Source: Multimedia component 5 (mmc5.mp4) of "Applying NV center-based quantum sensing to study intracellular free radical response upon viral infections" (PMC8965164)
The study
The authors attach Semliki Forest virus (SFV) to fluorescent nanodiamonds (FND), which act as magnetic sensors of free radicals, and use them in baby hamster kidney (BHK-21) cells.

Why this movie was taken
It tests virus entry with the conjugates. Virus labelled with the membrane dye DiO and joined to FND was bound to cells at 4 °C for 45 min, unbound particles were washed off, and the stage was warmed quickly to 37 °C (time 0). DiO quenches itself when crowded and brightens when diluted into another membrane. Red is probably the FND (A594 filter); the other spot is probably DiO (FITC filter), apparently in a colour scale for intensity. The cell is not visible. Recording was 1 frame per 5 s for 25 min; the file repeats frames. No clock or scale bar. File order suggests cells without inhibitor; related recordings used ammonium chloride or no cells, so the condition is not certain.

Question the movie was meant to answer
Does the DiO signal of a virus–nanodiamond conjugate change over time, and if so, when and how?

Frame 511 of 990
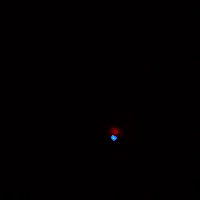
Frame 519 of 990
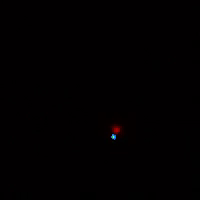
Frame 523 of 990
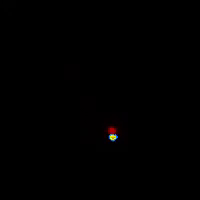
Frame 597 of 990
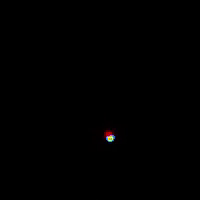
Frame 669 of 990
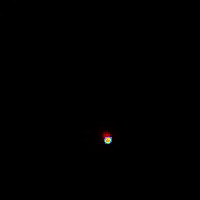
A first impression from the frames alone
The nanodiamond may lose turning freedom before the DiO jump. Seen: large swings occur until roughly frames 455-507. From frame 507 the diamond lies on nearly the same side of the virus, within a few tens of degrees, through the jump at frame 523 and to about frame 921. The orientation therefore seems to settle tens of seconds before the main DiO rise. Inference: tighter confinement, for example in a small endosome or by additional membrane contacts, could come first and fusion second. The alternative is that merging itself locks the conjugate. The order matters because rotation could then report a stage that DiO does not.

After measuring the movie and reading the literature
Virus-diamond pair quiets near the dye jump
In one virus-nanodiamond pair the turning quiets around the time of the dye jump, but whether it quiets just before or just after the jump depends on how settling is defined, so the claim that turning stops first is not established.

What could not be tested comes first. Only one conjugate in the available movies brightens, with no endosome or clathrin marker and no depth information. The order of events therefore rests on one pair and one jump.

The idea matters because a virus gripped by a pit or small endosome might stop turning before it fuses, giving a warning that the dye does not. I tracked the bearing of the dye spot from the diamond over about 231 distinct images.

The change in behaviour is real. Bearings sweep about 300° before frame 455 but only 66° from frame 526 to the end. No-cell pairs give noise of 2-5° per step (2 of 2 pairs), and resampling the pre-jump steps rarely produces so long a quiet phase (at most 1.6%).

The timing is ambiguous. In the first reader's favour, the bearing enters its final band at frame 509, and a pure-step model places the change there, 3-4 images before the jump at 523. Against, the pair is still turning: the bearing moves from -180° at 461 through -110° at 509 to -82° just after the jump and about -60° by 561. A model that ramps and then stops breaks at 533-569 and beats the pure step in seven of eight windows. The change in step size falls at 531, but two large steps carry that result. The quieting thus spans the jump, without a demonstrated lead.

Nor does the quiet point to confinement. The dye is already above its earlier range from frame 471, before any estimate of settling. The one ammonium chloride pair turns little from the start and never jumps, so little turning is not specific to fusion. The diamond dims by about a third at 501-521 and makes its largest step in the jump image, so focus, tilt or missing images may shape the apparent order.

The source paper plots the dye pre-rise and jump (Fig. 3h), and its 800 s and 850 s panels show different bearings. A word search found no mention of rotation; Figs 2 and 5 do not address it. The nearest known result opened is gold nanorods that stop rotating in clathrin-coated pits (PMC5638882). What might be new is a similar quieting near a viral dye jump, in one case.

Seen: swings, then quiet, around the jump in 1 of 1 brightening pairs. Untested: cause, generality, and any order finer than about ten images.

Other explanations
1. Confinement first, fusion second (reader's reading): about 15%. For: settling at 509 by band entry and pure step. Against: motion continues to about 542; DiO is already above its earlier range from 471; low turning occurs in the NH4Cl pair without a jump. This last result meets half of the reader's refutation: it shows little turning without brightening, not loss of turning.

2. Chance slow phase: about 10%. For: N = 1; a 20° stretch of 18 images occurs at frames 329-401. Against: the resampling result, at most 1.6%. These tests assume the pre-jump steps are representative.

3. Measurement, focus or missing images shaping the apparent timing: about 15% as the main cause, larger as a contributor. For: DiO area doubles and hides part of the FND; the FND dims about a third at 501-521, then recovers and steps 5 px in the jump image; a 64° step occurs at 461; the codec background resets at 523. Against: angles are stable to thresholds; DiO brightens while the FND dims.

4. Fixed colour misregistration: unlikely. The bearing sweeps nearly a full circle of radius 4.7 px, and two no-cell pairs have different offsets.

5. Two neighbouring objects, or an aggregate, instead of one rigid pair: not excluded. Fig. 5a shows cells with several DiO or FND spots side by side.

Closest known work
PMC5638882 (opened, passages): transferrin-coated gold nanorods rotate actively on the membrane, slow and stop in clathrin-coated pits, then rotate again after fission. Same: loss of rotation marks an entry stage. Different: nanorods, many events, clathrin label, no virus and no fusion readout. Left as possibly new: quieting near a viral DiO jump, seen once.

PMC8965164 (source, opened): the DiO jump only, no rotation found.

PMC2592694 (not opened, abstract only): single dengue virus tracking and fusion, no rotation mentioned in the abstract opening.

PMC9512794 (not opened, abstract only): rotational sensors in phagosomes; degradation, not fusion.

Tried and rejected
My first draft called the settling at 507 not real and gave a chance slow phase 35%. A check went against both: band entry and pure step give 509, and chance is at most 1.6%; both were revised. Change points on step variance are fragile without two large steps. Fixed misregistration was rejected as the main cause. A fixed-box analysis of mmc7 failed through drift and was replaced by moving boxes. mmc6 angles after frame 451 were not used, because the spots nearly coincide and the offset changes abruptly there.

